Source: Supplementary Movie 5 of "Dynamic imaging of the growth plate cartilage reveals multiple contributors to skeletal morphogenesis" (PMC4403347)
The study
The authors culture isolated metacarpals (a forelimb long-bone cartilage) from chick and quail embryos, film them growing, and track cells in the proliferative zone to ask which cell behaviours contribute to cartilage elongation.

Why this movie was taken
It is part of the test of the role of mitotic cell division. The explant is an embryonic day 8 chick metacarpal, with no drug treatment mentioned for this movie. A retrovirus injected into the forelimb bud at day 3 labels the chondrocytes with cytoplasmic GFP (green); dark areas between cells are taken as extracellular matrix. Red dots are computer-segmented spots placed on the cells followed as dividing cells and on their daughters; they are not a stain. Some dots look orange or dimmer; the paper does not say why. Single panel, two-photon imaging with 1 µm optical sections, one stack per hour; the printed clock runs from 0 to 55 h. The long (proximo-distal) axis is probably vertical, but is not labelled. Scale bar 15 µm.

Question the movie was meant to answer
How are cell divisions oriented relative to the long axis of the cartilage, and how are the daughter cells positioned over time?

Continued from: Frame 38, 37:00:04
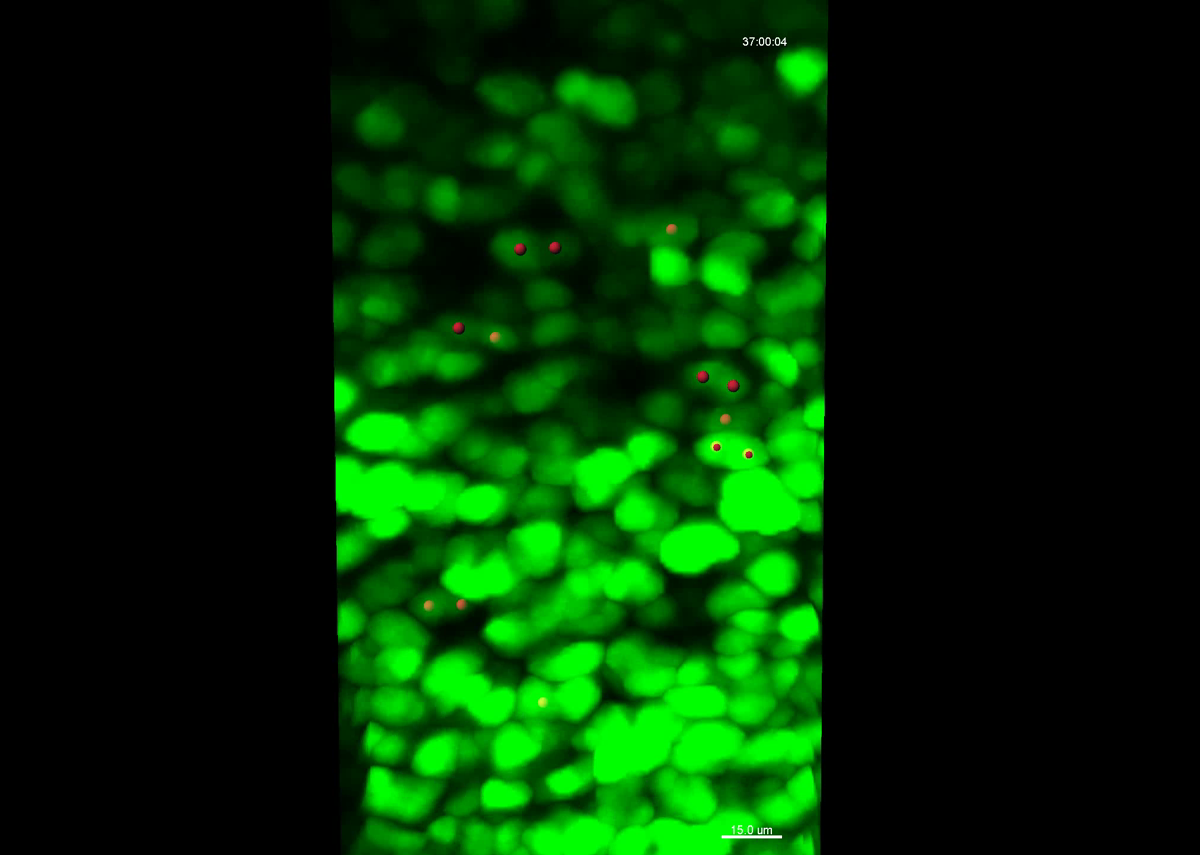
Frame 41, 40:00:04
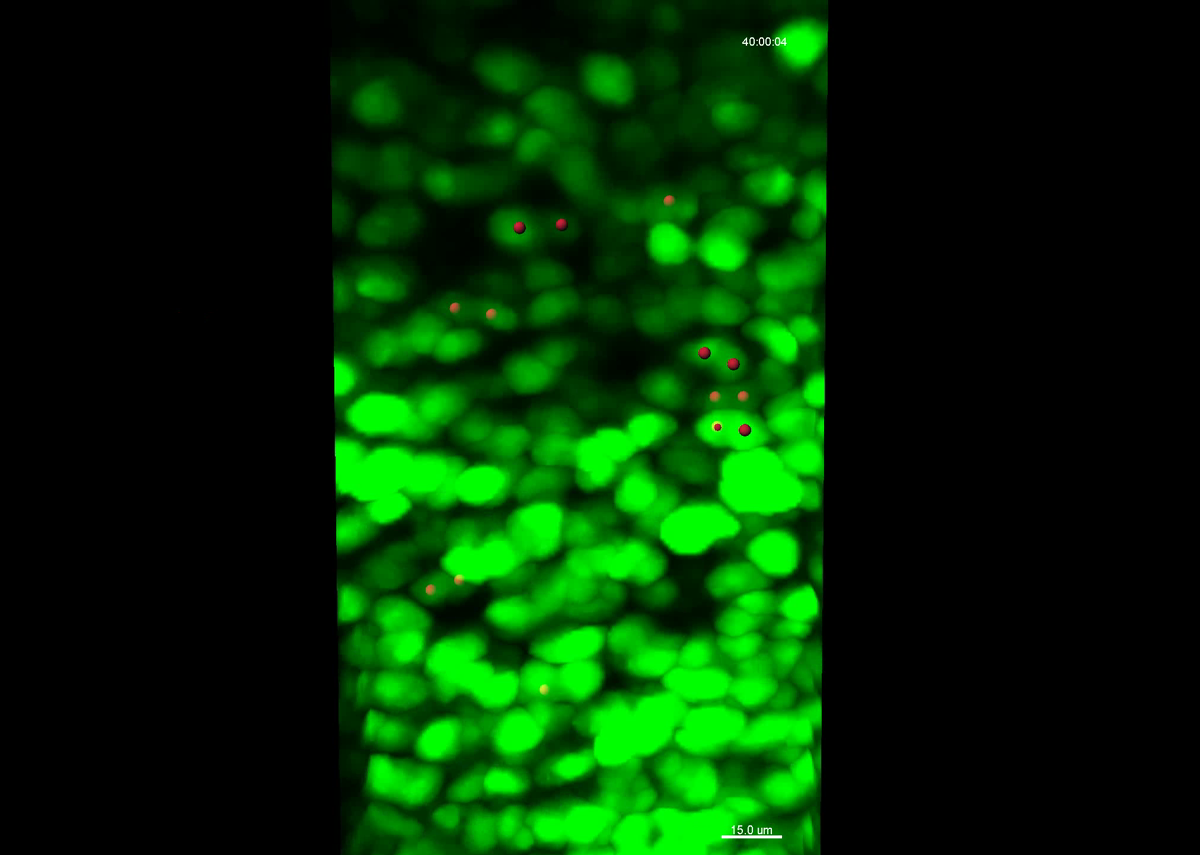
A sixth tracked chondrocyte divides between 38:00 and 39:00: the middle cell of the short column. Its daughters sit about 7 µm apart and almost exactly across the probable long axis. The mother was too dim to resolve its mitosis, so this rests on the spots. All three cells of the column have now divided, about 21 h apart from first to last, so sharing an axis did not synchronise their cycles. The column is now three rows of paired sisters, about 17–18 µm from end to end: division has widened it, not clearly lengthened it.

The sisters at the bottom of the column dip from 8 to 7 µm apart. This is within hourly scatter and still above their 6 µm at division, so it does not undo their slow separation. The oldest pairs, now 24–25 h past division, remain side by side; the lower pair's tilt of about 20° appears only in the last hour.

The tissue lengthens by about 1%, much as in the preceding hours and spread along the axis, probably through matrix swelling or cell enlargement. The larger spread between the outermost marked cells is mostly scatter in spot placement.

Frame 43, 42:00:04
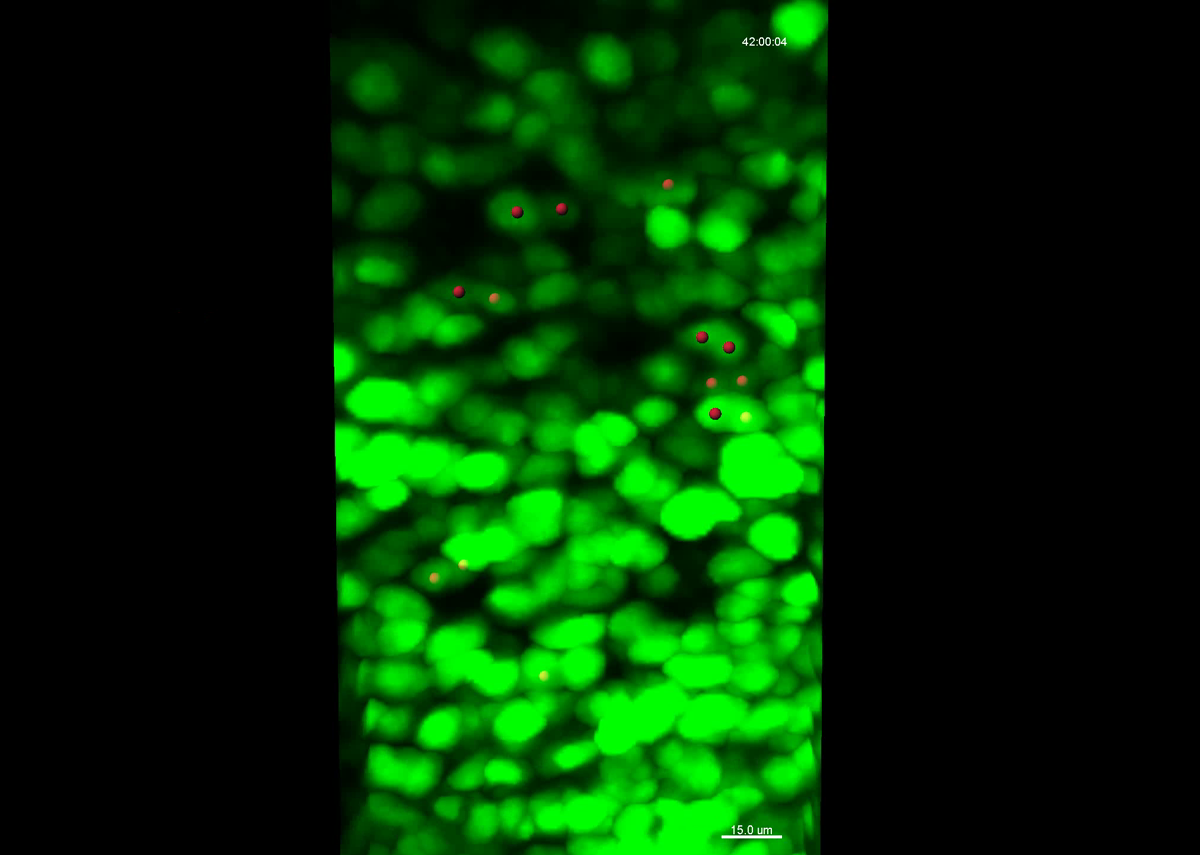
No tracked chondrocyte divides in these two hours: six sister pairs and two single cells persist, and the sisters still lie mainly across the probable long axis. One exception is hinted at. The lower pair, about 27 h past division, keeps the tilt I noted at 40:00 through every hourly frame, and it rises from roughly 19° to about 25° from perpendicular. This could be an early, slow rotation of sisters past one another, or uneven pushing by brightly labelled neighbours. It is far from a stack, and the two middle-region pairs of similar age have not turned further.

The newest sisters, 3–4 h old, stay side by side about 7–8 µm apart, so the column remains three paired rows. Its length is about 18 µm, barely above the earlier scatter. The sisters at its bottom are back at about 8 µm apart.

The tissue lengthens by about 1% in two hours, against a shared upward shift of 3–4 µm. That is about 0.4–0.5% per hour, roughly double the rate of the quiet period, and it comes almost wholly along the axis, with no measurable widening. Matrix swelling or cell enlargement is probably picking up again.

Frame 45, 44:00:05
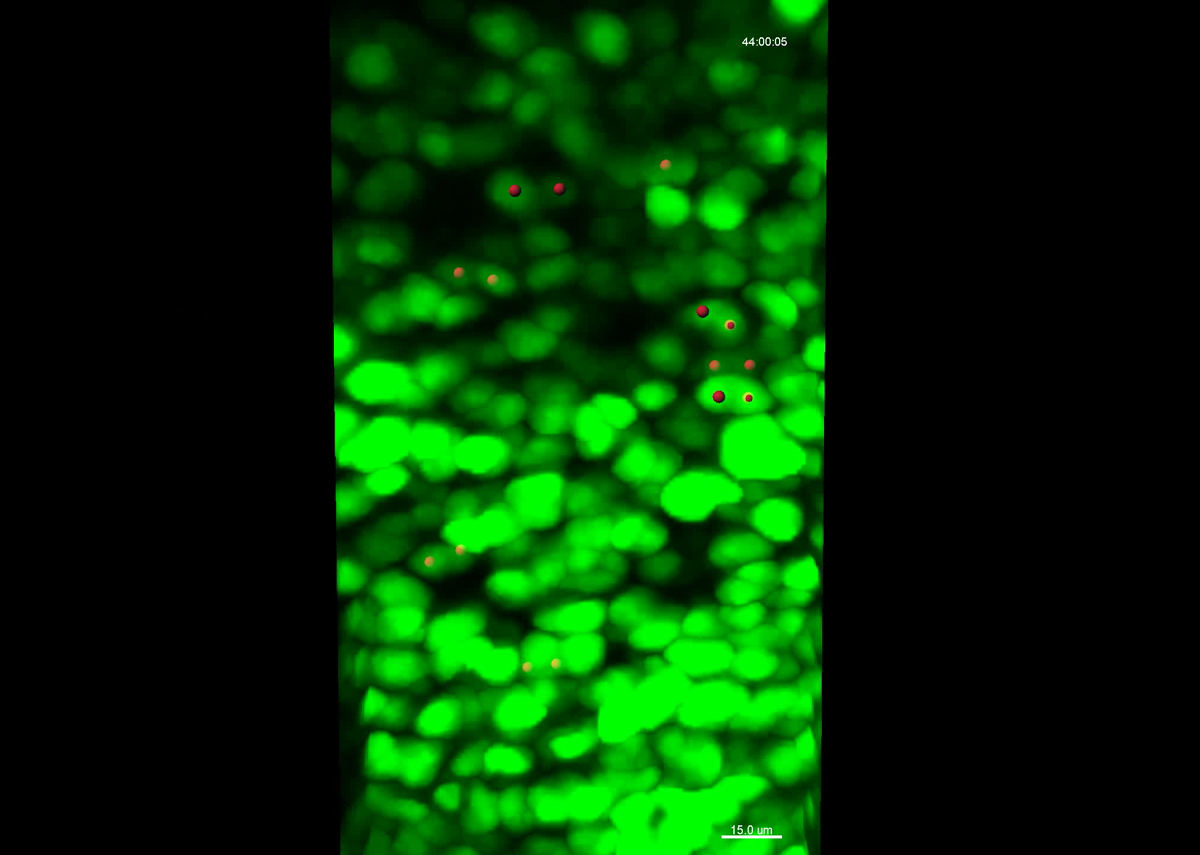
A seventh tracked chondrocyte divides between 43:00 and 44:00, this time the lowest one, in the crowded, rounder zone. Its daughters appear about 7 µm apart, within 10° of perpendicular to the probable long axis. Transverse division therefore extends beyond the clearly flattened middle cells. The mother's outline is hidden among brighter neighbours, so neither shape nor polarity cues can be singled out. One tracked cell remains undivided.

The lower pair does not support the early rotation I suggested at 42:00: its tilt falls to about 18°, then returns to 21°. The tilted pair atop the column reaches about 27–28°, a small rise that needs to persist. No sisters have stacked.

The tissue lengthens by about 1.5%, a clear quickening, with the stretch graded along the whole field and little widening. The column itself goes from about 18 to 20 µm, mainly between its upper and middle rows in the last hour, although positional scatter may contribute. The dividing cell lies elsewhere, so matrix swelling or cell growth is the likelier cause.

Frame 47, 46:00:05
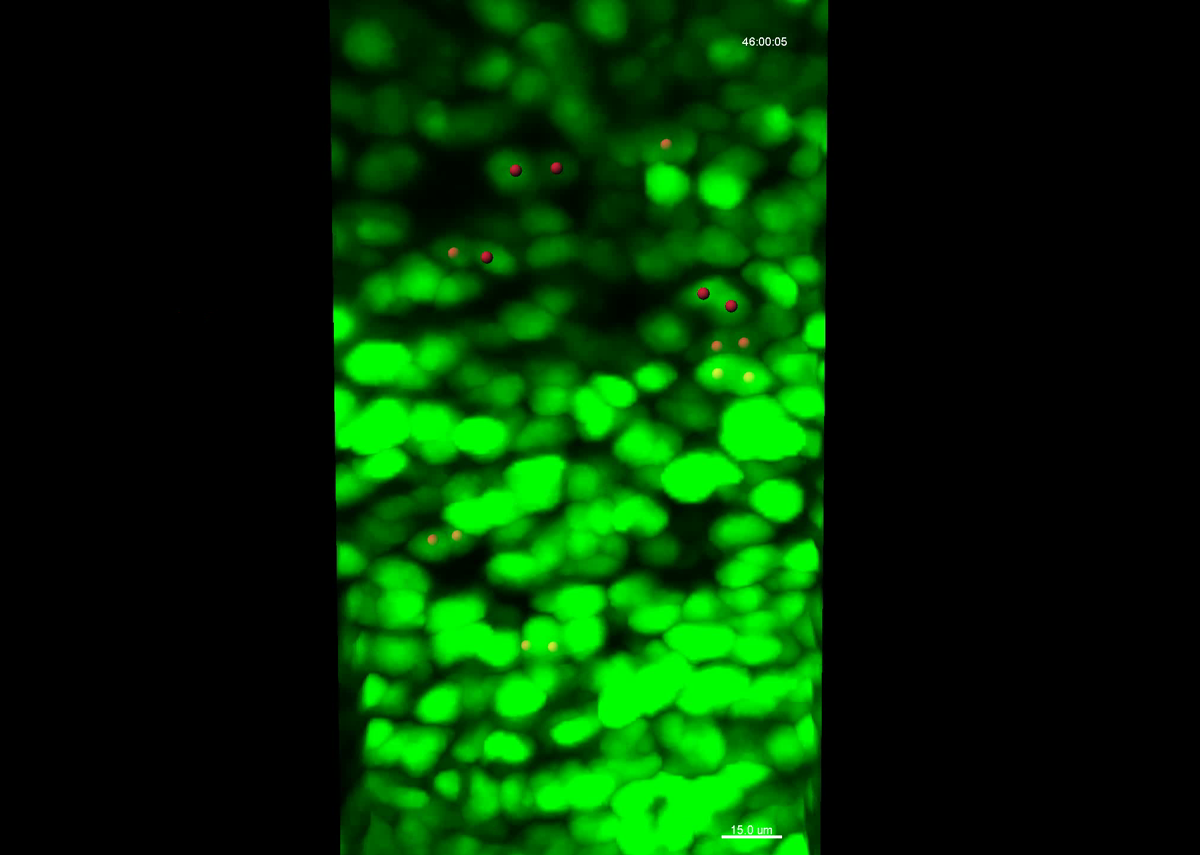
No tracked chondrocyte divides here, yet the cartilage keeps lengthening along its probable long axis, by about 1.3% in two hours. Seven sister pairs and one single cell persist, all shifting about 5 µm upward, so the outermost marked cells barely separate. The surrounding chondrocytes show the stretch more reliably: those at the top of the field move nearly 6 µm, those near its bottom about 3.5 µm, with a smooth gradient between. There is almost no widening. Matrix swelling or cell enlargement spread through the tissue would give this pattern.

The short column stays near 19 µm, so part of its rise at 44:00 may have been positional scatter.

Sisters still stay side by side. The lower pair, about 31 h past division, flattens from 23° to roughly 10° of tilt in the last hour, further evidence against progressive rotation. The pair atop the column keeps about 24° in each hourly frame, so its modest tilt persists without growing. Sister spacings mostly change within scatter, perhaps because shared matrix and crowded neighbours confine them.

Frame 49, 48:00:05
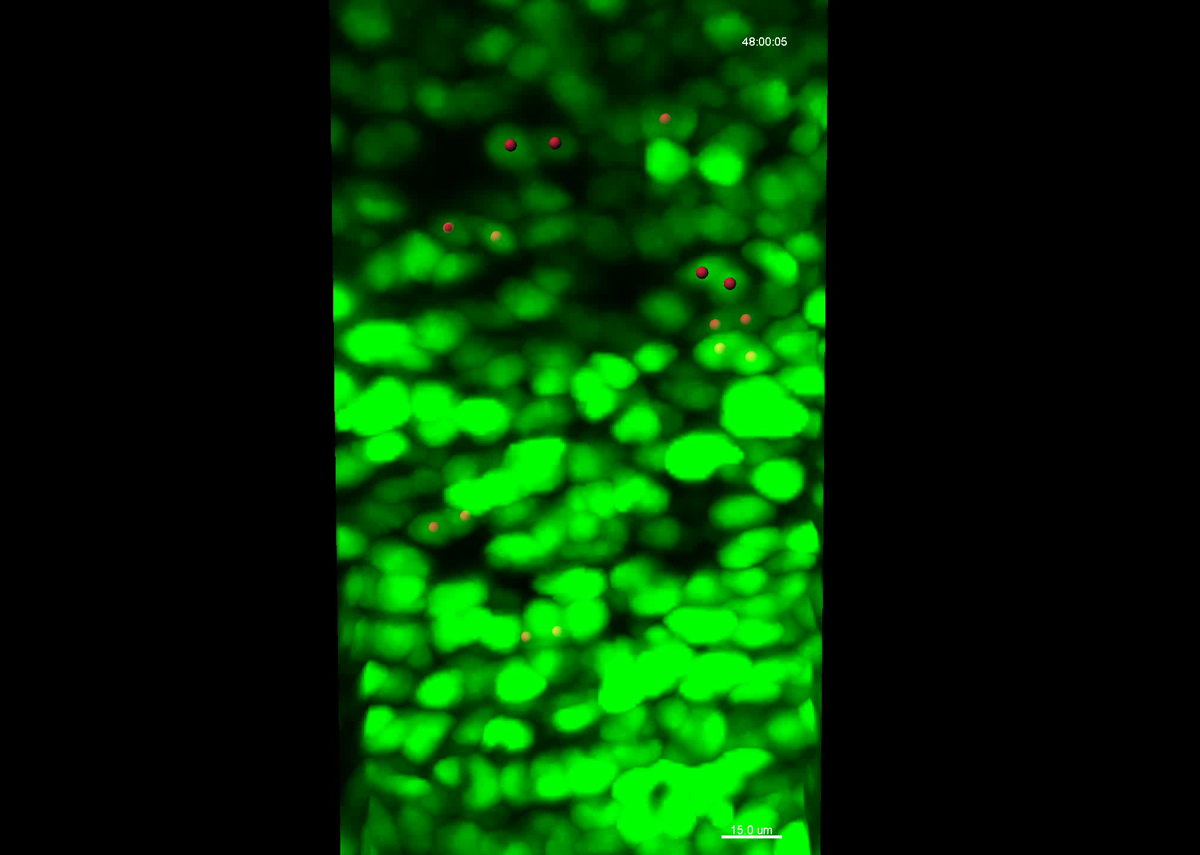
The cartilage goes on stretching along its probable long axis, without any tracked division: seven sister pairs and one single cell persist. The tissue lengthens by about 1.4% over the two hours, with both hours contributing. The stretch is graded along the whole field and somewhat stronger low down: the upper marked cells move about 6 µm upward, the lower pair about 4 µm and the lowest pair only 3 µm. The column itself stays near 19 µm. Matrix swelling, cell growth or untracked divisions could contribute.

Sisters are not stacking; if anything some spread sideways. The left middle-region pair, about 32 h past division, separates in both hourly steps, from about 8 to 10 to 12 µm, probably through cell spreading or new matrix between them. Four other pairs widen by about 1–2 µm, which partly overlaps scatter, while the top and bottom pairs of the column do not change. Confinement of sisters is therefore not strict.

The lower pair returns to about 20° of tilt, so its flattening at 46:00 was transient.

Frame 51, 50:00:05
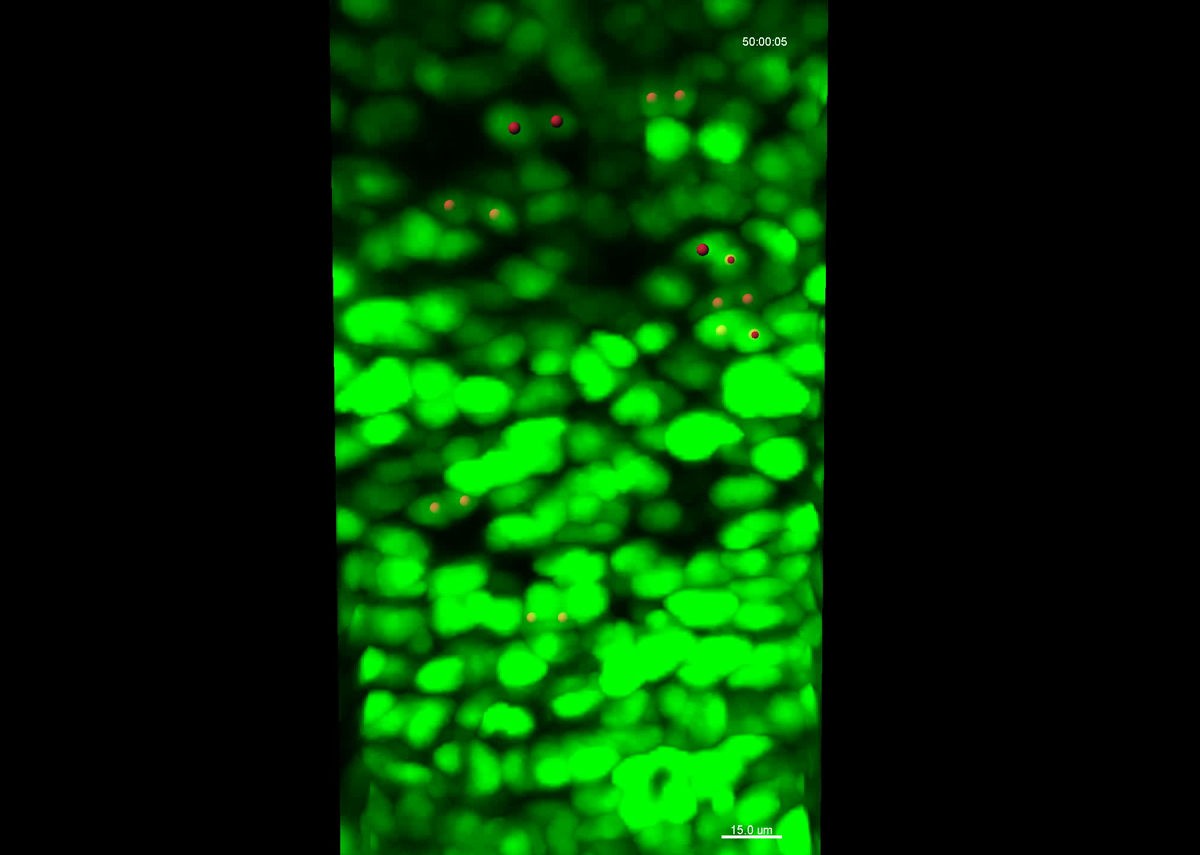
The last undivided tracked chondrocyte, uppermost in the field, divides between 49:00 and 50:00, so all eight tracked cells have now produced two daughters. These newest sisters sit about 7 µm apart and within 10° of perpendicular to the probable long axis, lying across the dim, broad outline of their mother. All eight divisions were thus roughly transverse, spread over about 35 h, consistent with orientation being controlled by cell shape or polarity cues while timing is not shared. Because these cells were chosen as dividers, they say nothing about how often chondrocytes divide.

Still no sisters stack, even the oldest at 34–35 h. The left middle-region pair keeps its wider spacing, about 11–12 µm, so that sideways separation was real. Tilts of the lower pair and the pair atop the column stay within earlier scatter.

The tracked span lengthens about 1%, within a shared upward shift of 4–6 µm. The new division adds width locally, so matrix swelling or cell growth more likely supplies this small stretch.

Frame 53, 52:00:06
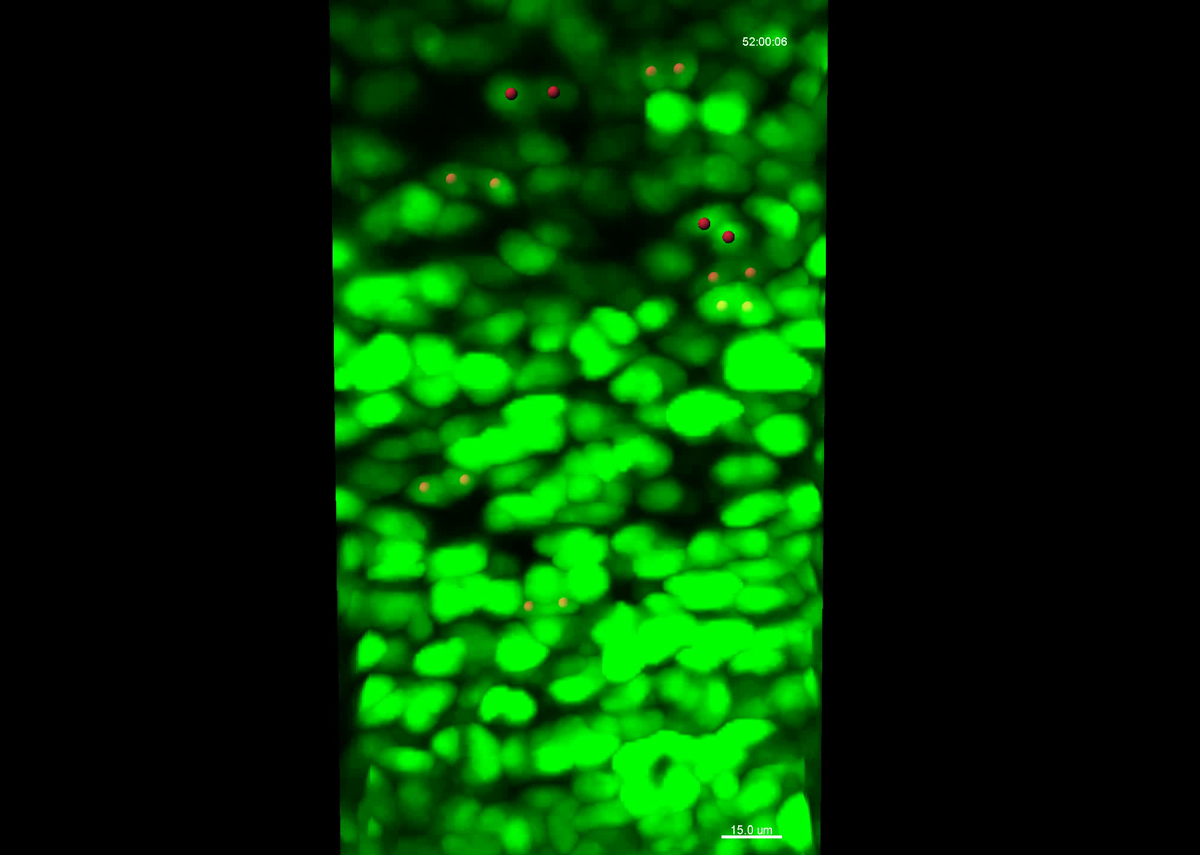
The cartilage lengthens along its probable long axis by about 2%, noticeably faster than in the previous hours. The stretch is spread along the whole field: cells at the top shift about 7 µm upward, the column about 6, the lower pair about 5 and the lowest pair 3, in step with the untracked chondrocytes around them. Growth is therefore distributed and graded, not confined to one band. The column shows no change, though over two hours its share would be only about 0.4 µm, within scatter. The tissue also widens slightly, by less than 1%. Matrix swelling, cell enlargement or untracked divisions could all contribute.

All sixteen daughters persist. Sisters still lie across the axis, even the oldest at about 37 h. The column's middle pair widens from about 7 to 9 µm and holds there for two frames, while the pair below narrows from about 8 to 6; uneven neighbour pressure or spot scatter could explain both. The lower pair jumps to 10 µm in the last hour only. The left middle-region pair dips to 10 before reaching 11 µm, so its wider spacing broadly holds. The tilt atop the column reaches about 30°, still far from stacking.

